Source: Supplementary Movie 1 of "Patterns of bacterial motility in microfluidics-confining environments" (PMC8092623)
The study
The authors film individual cells of five motile bacterial species, differing in size, shape and flagellar arrangement, swimming in PDMS microfluidic structures of various geometries, without external flow or chemical gradients.

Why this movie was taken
It covers the least confining structures, large quasi-open chambers called "plazas", made with two ceiling heights. Ten panels: columns, left to right, are Vibrio natriegens, Magnetococcus marinus MC-1, Vibrio fischeri, Pseudomonas putida and Escherichia coli; the top row is 6 µm tall chambers, the bottom row 4 µm. Cells are in LB medium, except M. marinus in PBS. Coloured lines are representative trajectories added by the authors; the printed legend gives the trajectory class for each colour: red, along walls; green, ping-pong like; purple, circular (longest); yellow, circular (smallest); cyan, random. Imaging differs between panels; the modality is not stated in the text available. Each panel has its own clock, starting at 00:00 s, and the clocks do not show the same time at the end. No scale bar is visible.

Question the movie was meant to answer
How do cells of each species move within the chamber and relative to its walls, and does ceiling height matter?

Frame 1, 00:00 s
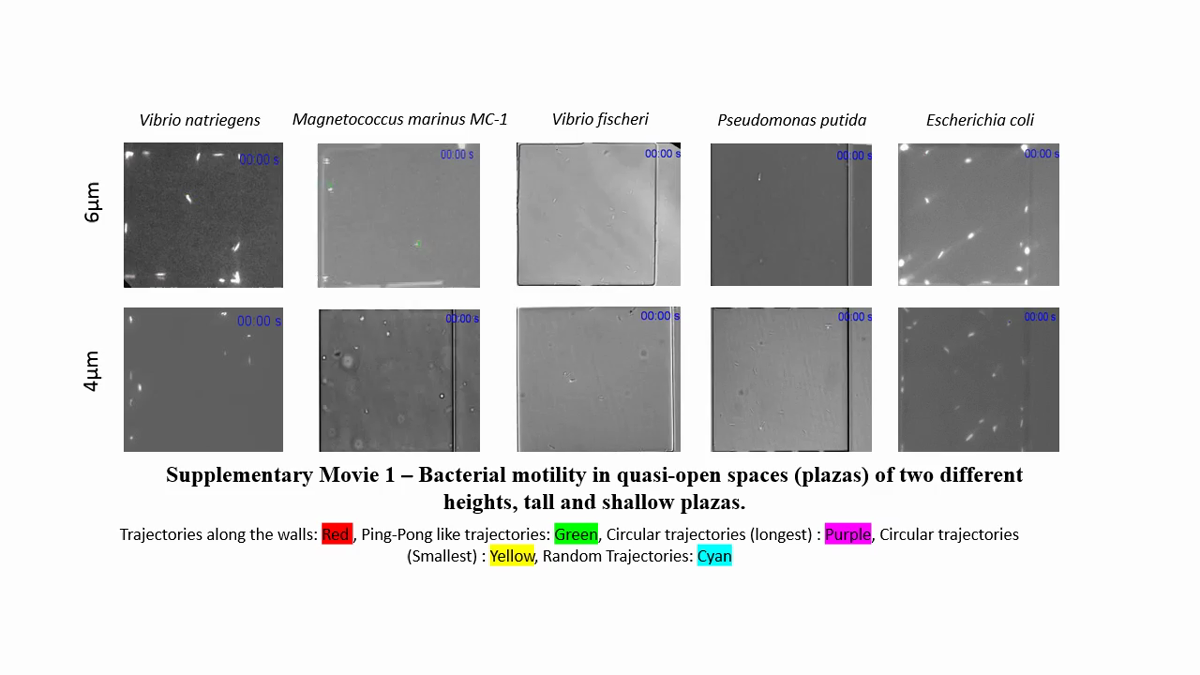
These chambers hold five flagellated bacteria that convert ion flow across the inner membrane into flagellar rotation. From other work, E. coli bundles several flagella from around its body to run and separates them to tumble; P. putida and V. fischeri carry polar tufts; and the near-spherical M. marinus drives itself with two flagellar bundles on one side (PMC7010408). At this scale viscosity dominates, so a cell stops almost as soon as its motors do. Near a surface, rods commonly stay alongside it, and the counter-rotation of body and flagella bends their paths into circles. With no flow or imposed gradient, the chambers test how propulsion and cell shape interact with side walls, and whether lowering the ceiling from 6 to 4 µm, which brings floor and ceiling closer to every cell, changes that.

At time zero, V. natriegens cells already lie mostly along the edges and in the corners of the tall chamber, several parallel to a wall, which suggests wall accumulation. E. coli occupies both interior and edges, while V. fischeri and P. putida are harder to see, low-contrast cells scattered through the interior. M. marinus appears as compact bodies, with two ping-pong tracks just beginning in the tall chamber. One still cannot separate swimmers from stuck cells, so wall-following remains to be shown.

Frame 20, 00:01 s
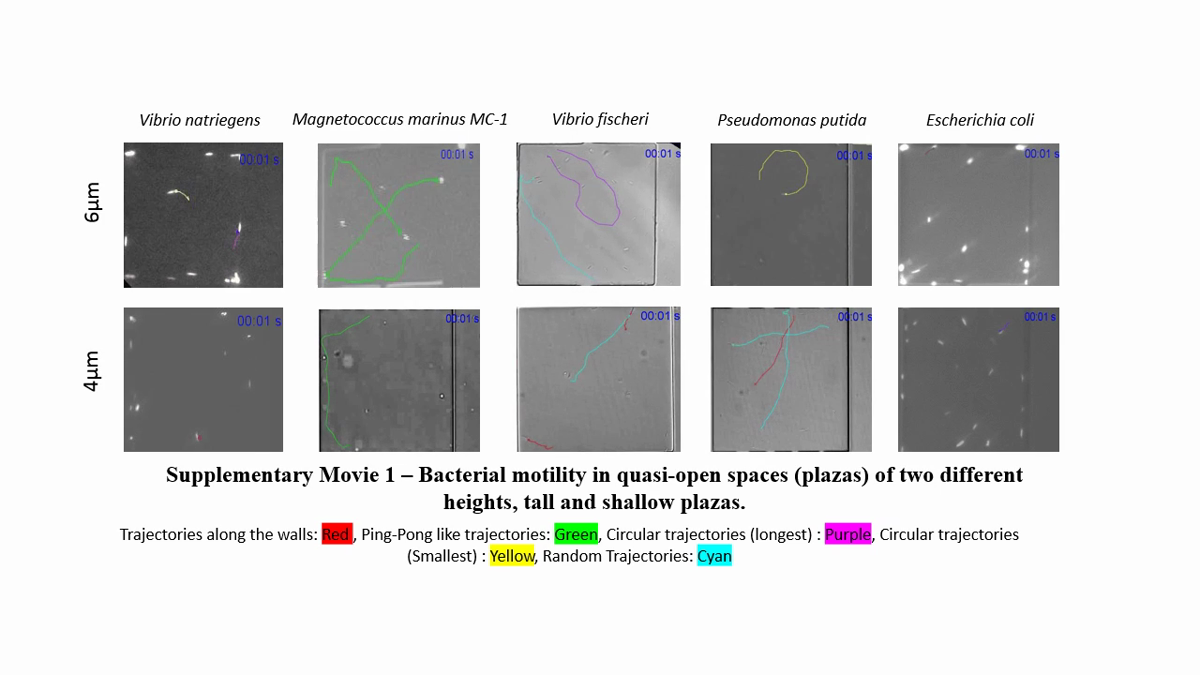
M. marinus, V. fischeri and P. putida swim several times faster, relative to their chambers, than the other two species. M. marinus covers roughly 1.4 to 1.7 chamber widths per second on its own clock and runs nearly straight across much of the tall chamber; one cell turns near a corner and heads back through the interior. A near-spherical body probably aligns with a wall less strongly than a rod does. Yet contact is not always brief: one tall-chamber cell slides along an edge into the corner, and a shallow-chamber cell follows almost a whole side wall, although its track is classed as ping-pong. A tracked V. fischeri in the tall chamber is nearly as fast, and P. putida is perhaps half to two thirds as fast.

P. putida traces most of a circle in the tall chamber, consistent with the torque of counter-rotating body and flagella near floor or ceiling, but takes straighter paths in the shallow one. Opposing torques from two nearby surfaces could explain that, though these are few, selected tracks. V. fischeri makes a broad loop when tall and a short run along a wall when shallow. V. natriegens and E. coli cover only about a fifth of a chamber width per second. Several V. natriegens at the tall chamber's edges slide along them as far as the free cell swims, while the corner clusters hold still and may be stuck.

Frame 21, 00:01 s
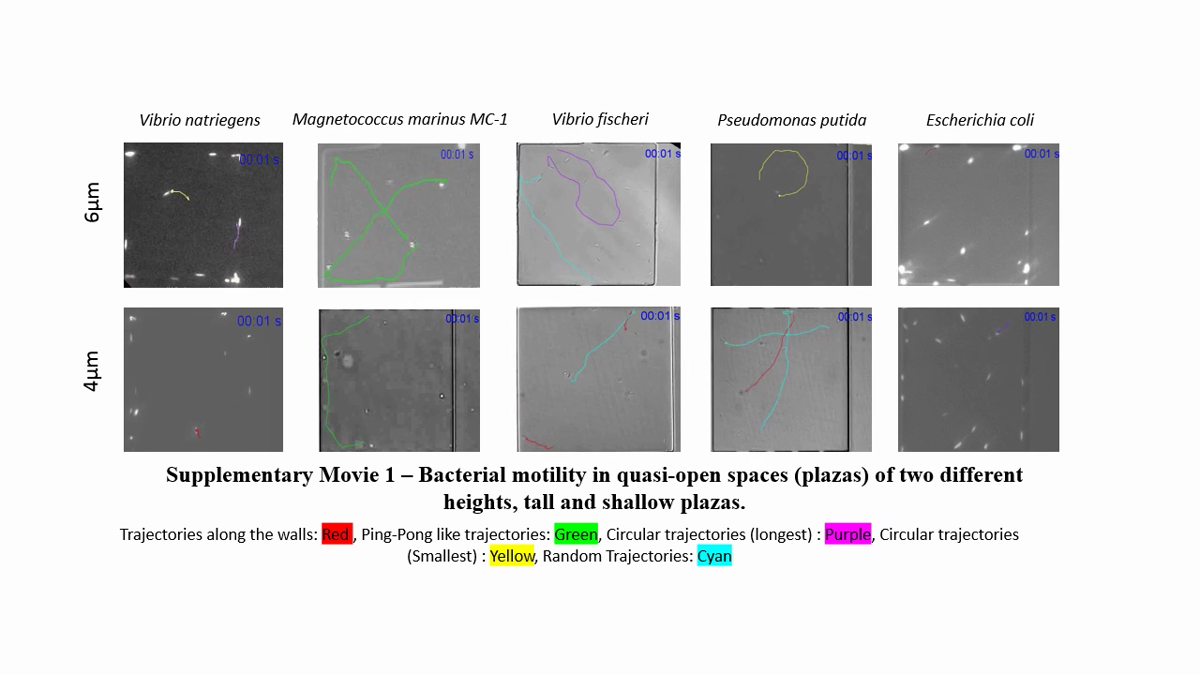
V. natriegens at the edges of the tall chamber keep creeping along the walls in this fraction of a second, about as far as the free cell in the interior and the tracked cell swimming up the side wall, while a corner cluster holds still. The shallow chamber shows the same mixture. A rod pushed by its flagellum probably meets the wall obliquely, is turned parallel to it, and stays while thrust continues. Stationary cells may be adhered or trapped.

In the shallow chamber, the tracked M. marinus rounds the corner and starts along the next edge, so even this near-spherical cell can sustain wall contact. Tall-chamber cells continue across the interior.

P. putida extends its circle in the tall chamber. In the shallow one, the cell classed as wall-following is still crossing the interior, so that label cannot yet be judged. E. coli has begun a tracked run toward a wall in the tall chamber, while V. fischeri changes little.

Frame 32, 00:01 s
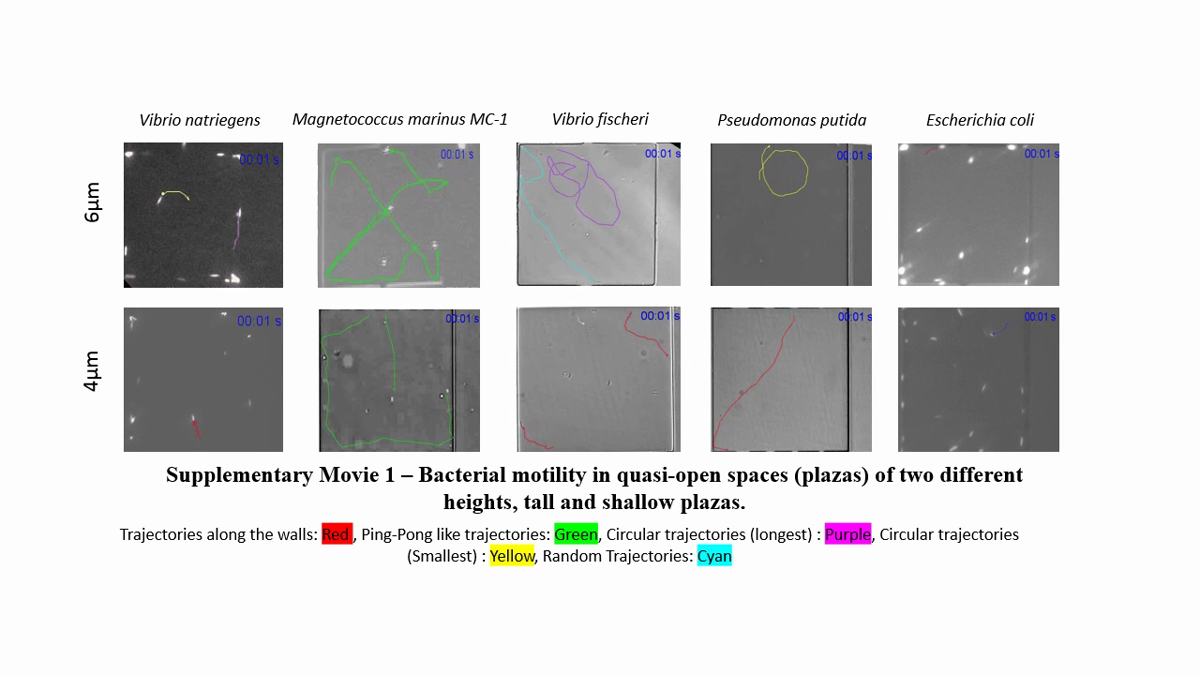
M. marinus now shows both wall retention and rebound. In the shallow chamber, the tracked cell finishes the bottom edge, rounds a second corner and climbs part of the opposite side, while another leaves the top wall almost straight into the interior. In the tall chamber, one cell returns from a lower corner toward the centre, another turns back at the opposite corner, and a third turns sharply, then reaches the top wall. Sustained contact with three walls weakens my suggestion that a near-spherical body should barely align; approach angle or flagellar orientation may decide the outcome.

P. putida closes its circle in the tall chamber and begins another turn, as expected from steady torque near floor or ceiling. Its shallow-chamber counterpart reaches the side wall and bends toward the corner, the first support for its wall-following label. V. fischeri adds tight, angular turns when tall, possibly reorientations, and reaches a side wall when shallow. V. natriegens and E. coli advance only slightly.

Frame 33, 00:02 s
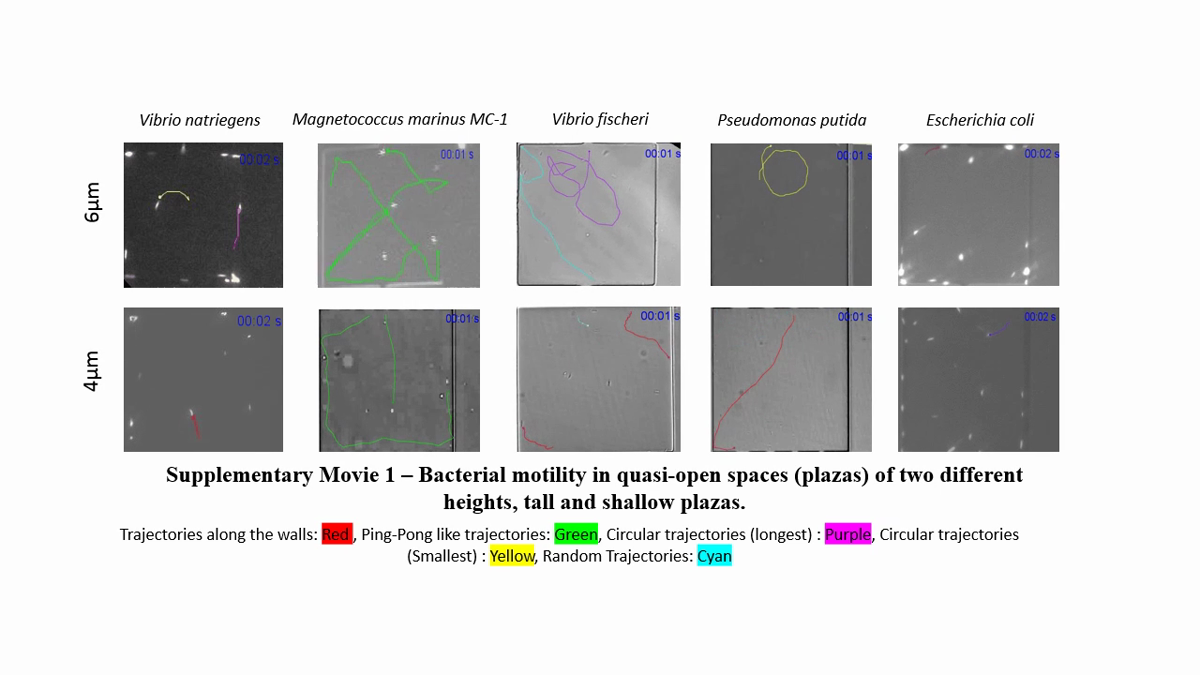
V. natriegens keeps swimming at a modest pace, and two of its cells now differ in path. In the tall chamber, one bends steadily through an arc and starts down its far side, as expected if a nearby floor or ceiling resists the counter-rotating body and flagella. The other, classed as circular, still runs almost straight along its long axis; it lies on the line joining two corner clusters, so the side wall is probably holding its path straight. The shallow-chamber cell classed as wall-following has yet to reach a side wall.

M. marinus in the shallow chamber continues both behaviours already seen: one cell climbs along the side wall while another heads deeper into the interior. The tall-chamber cells scarcely advance. E. coli extends a short interior run in the shallow chamber, and V. fischeri gains one brief track near the top wall there. P. putida is essentially unchanged. Nothing here yet separates an effect of ceiling height from differences between individual cells.

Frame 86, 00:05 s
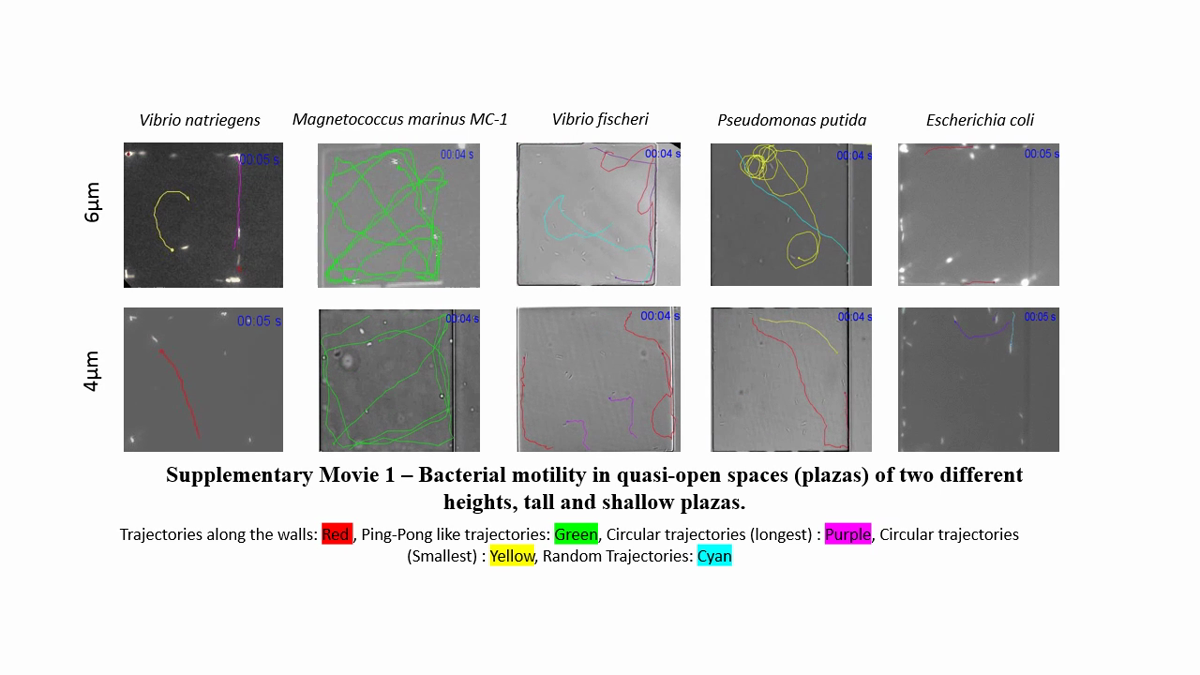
Wall guidance now shows clearly in the rods. In tall-chamber V. natriegens, the straight-running cell climbs the side wall to the upper corner, and a second cell, with a fainter third behind it, leaves the lower corner and climbs the same wall. The free cell, meanwhile, keeps arcing through most of a circle. The shallow-chamber cell still crosses open space.

P. putida shows two cells in the tall chamber. The first, after its wide circle reaches the top wall at about 1.5 s, goes on in loops about half as wide without changing turning sense. From about 2.5 s a second cell is tracked: it starts beside those loops, sweeps almost straight downward, then enters a small circle of its own. A cell that comes closer to floor or ceiling would curve more tightly; a switch in flagellar mode, known in this species (PMC5711944), could also change curvature. In the shallow chamber, one cell crosses to the bottom wall, rounds the corner and climbs the side.

V. fischeri follows walls at both heights, with one shallow-chamber cell bulging away and returning. M. marinus keeps crossing between walls, although tall-chamber tracks pile up in one corner, suggesting temporary trapping. E. coli adds short wall runs when tall and an interior arc when shallow.

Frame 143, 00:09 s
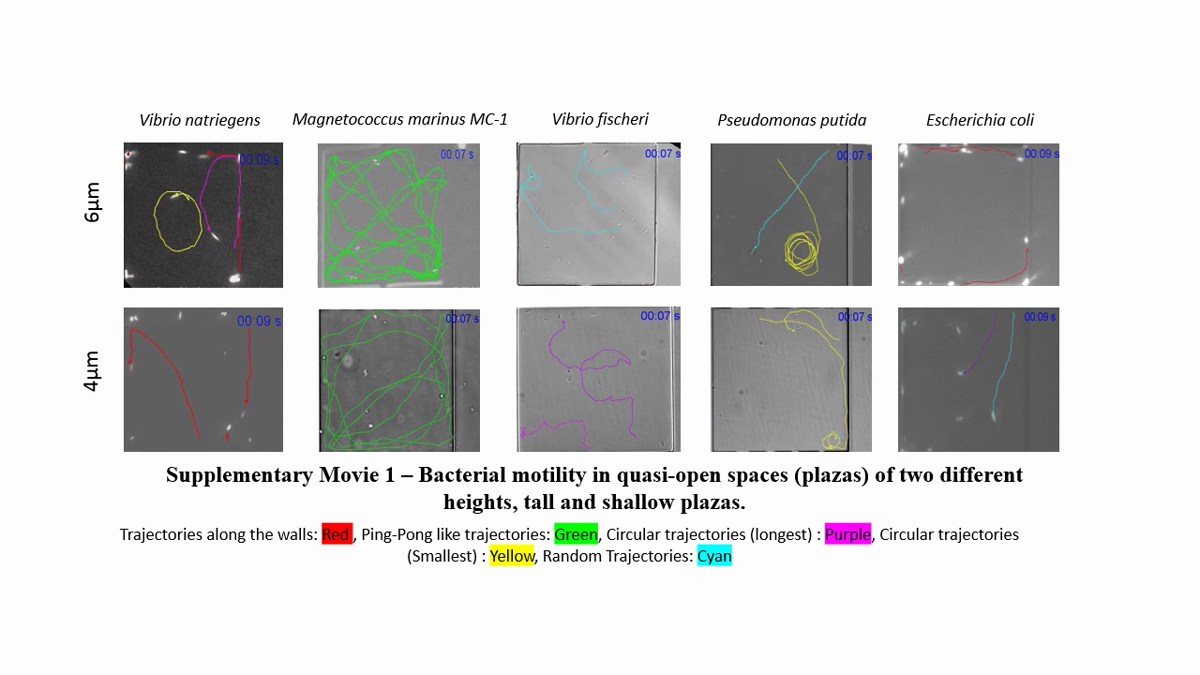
Near-surface circling shows most clearly in P. putida, and at both heights. In the tall chamber the cell that swept down laps almost the same small circle repeatedly, so its distance from floor or ceiling probably stays steady, while another crosses the interior nearly straight. In the shallow chamber a cell descends the side wall to the corner, follows the bottom wall a little way and loops tightly there, which weakens my suggestion that two nearby surfaces cancel the torque. It circles clockwise on the screen, like the tall-chamber cells, but another cell near the top wall starts to bend counterclockwise. Near one coverslip, pushing P. putida always curve right and pulling ones left (PMC5711944), so the two cells may be at opposite surfaces or in different modes. The wall-following cell curves off near the top into the interior.

In tall-chamber V. natriegens, the free cell closes its circle after about 8 s; of the two leading wall cells, one bends away near the corner into open space while the other turns along the top wall. The shallow-chamber cell finally meets a side wall and turns along it. E. coli rounds a corner along the walls when tall, but arcs gently through the interior when shallow. V. fischeri shows mainly interior paths; M. marinus is unchanged in behaviour.

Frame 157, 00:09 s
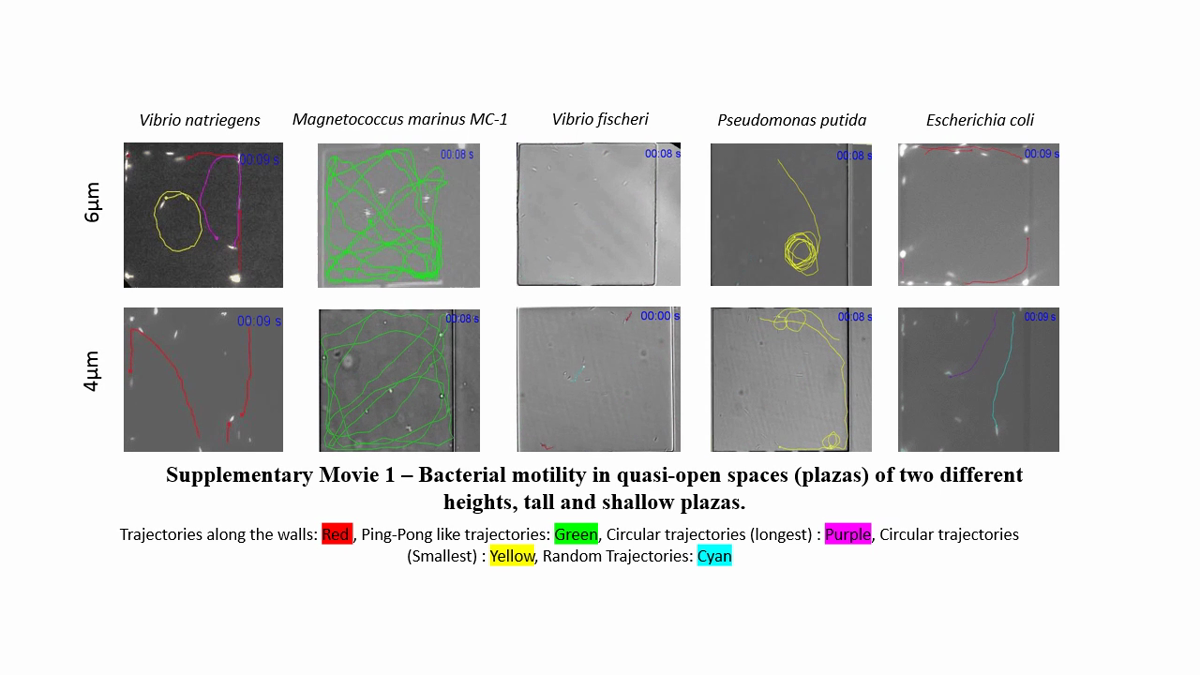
Tall-chamber V. natriegens shows how circling and wall guidance can combine in one path. The cell that climbed the side wall and left near the corner now swings back toward that wall, nearly completing a wide loop, which supports its circular label. The free cell starts a second lap with the same turning sense, so both probably feel a similar torque from one horizontal surface, while side walls flatten the larger loop. Another cell keeps following the top wall.

P. putida keeps retracing its small circle when tall. Near the shallow chamber's top wall one cell completes a counterclockwise loop and starts another, opposite in sense to the loops by the lower corner. A 4 µm ceiling therefore does not abolish curvature, and either surface may be in use. Shallow-chamber E. coli curves more strongly across the interior, while its tall-chamber cell climbs slightly along the side wall. M. marinus keeps making fast crossings.

V. fischeri loses its tracks at both heights, but in the shallow chamber the clock restarts at zero and the same recording plays again, so its new short paths are not changed behaviour.

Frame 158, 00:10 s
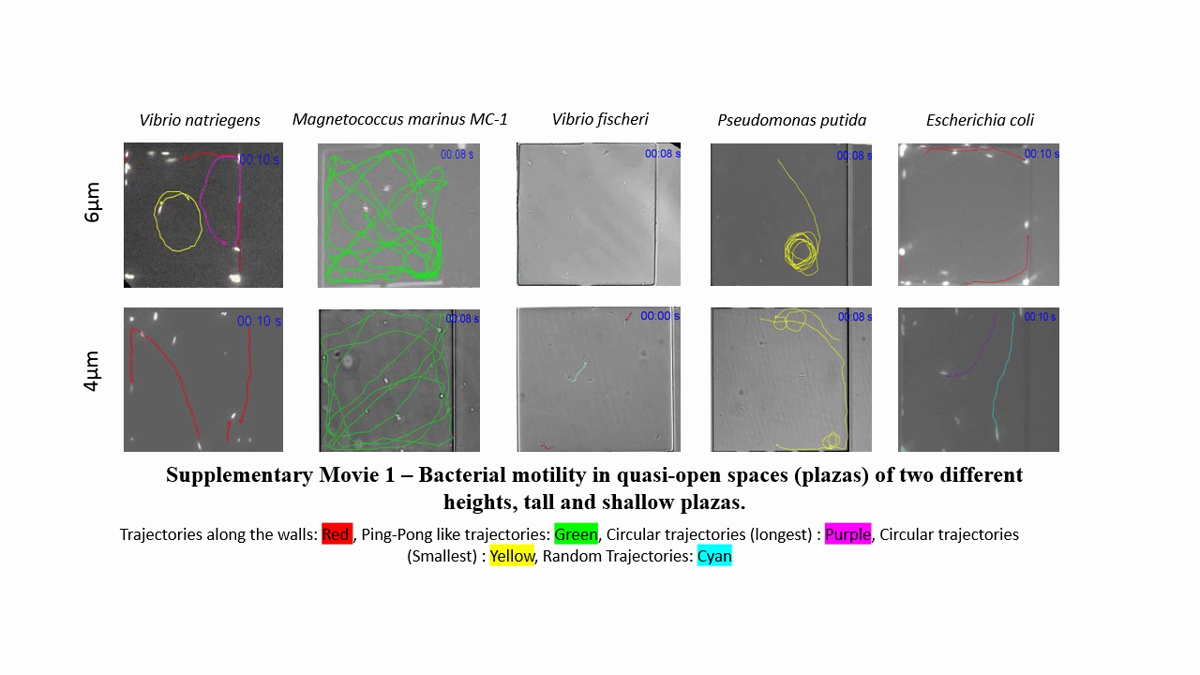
Tall-chamber *V. natriegens* has all but closed its wide loop: the cell that left the corner has swung back close to the side wall, where its body now lies almost at the point where its track began. Its steady bend suggests continued torque from the floor or ceiling, and its return suggests that leaving a wall can be temporary. Behind it, another cell climbs slightly farther along the same wall, while the free cell extends its second lap in the same turning sense.

In the shallow chamber, one *V. natriegens* cell keeps descending the side wall after its turn. Near the opposite side, another moves downward as a neighbour heads upward, so they probably swim under their own power rather than drift together in a flow.

The other species change too little to add evidence about ceiling height; *V. natriegens* itself sustains wall-following at both heights.

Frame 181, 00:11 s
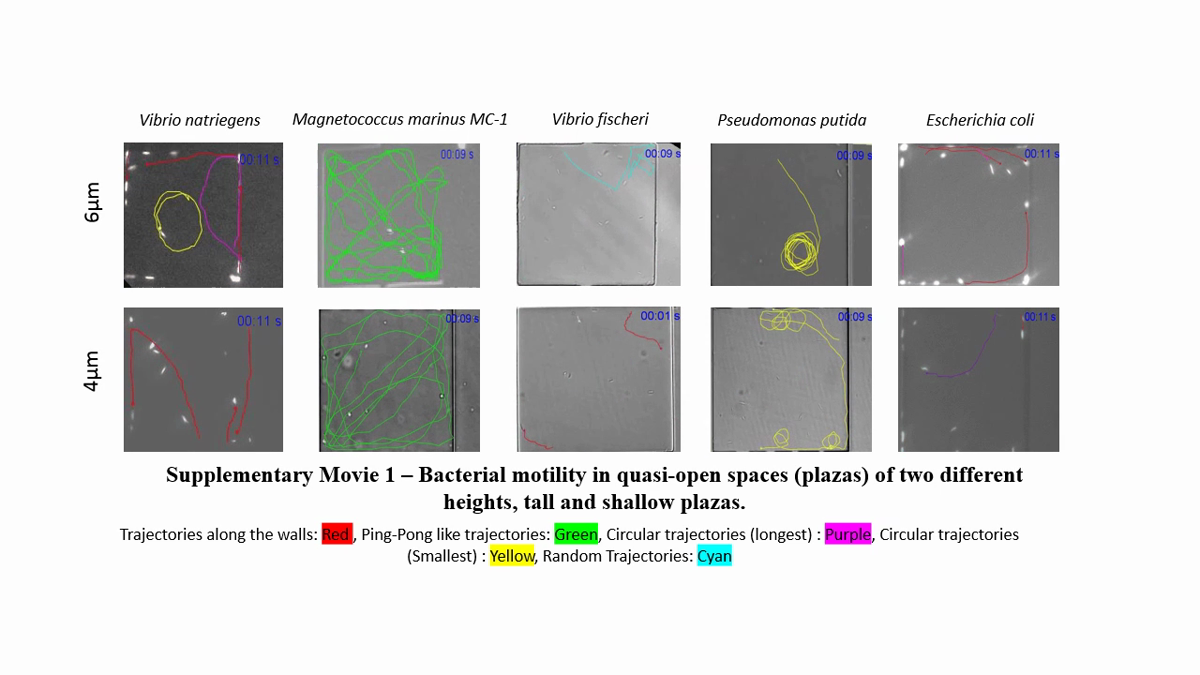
Surface guidance carries one tall-chamber *V. natriegens* cell along most of the top wall, but near the far end it peels away at a shallow angle, its path now clear of the cells resting on that wall. A slight outward tilt, perhaps from surface torque or rotational diffusion, could free a rod without any flagellar switch. The wide-looping cell meets the side wall again near the lower corner and turns parallel to it, while a second cell pokes up the wall from the corner cluster below. The free cell's second lap runs slightly inside its first, as expected from nearly steady torque near one horizontal surface. The shallow-chamber cell continues down its side wall.

*E. coli* climbs farther along the tall chamber's side wall, and two others start to peel off the top wall; its shallow-chamber cell keeps arcing through the interior. *P. putida* retraces its circle when tall and adds a tight loop by the bottom wall when shallow, again opposite in sense to the loops near the top wall. *V. fischeri* gains an irregular, angular path when tall, possibly from reorientations; in the shallow chamber's replay, one cell rounds a lower corner. *M. marinus* keeps making rapid crossings.

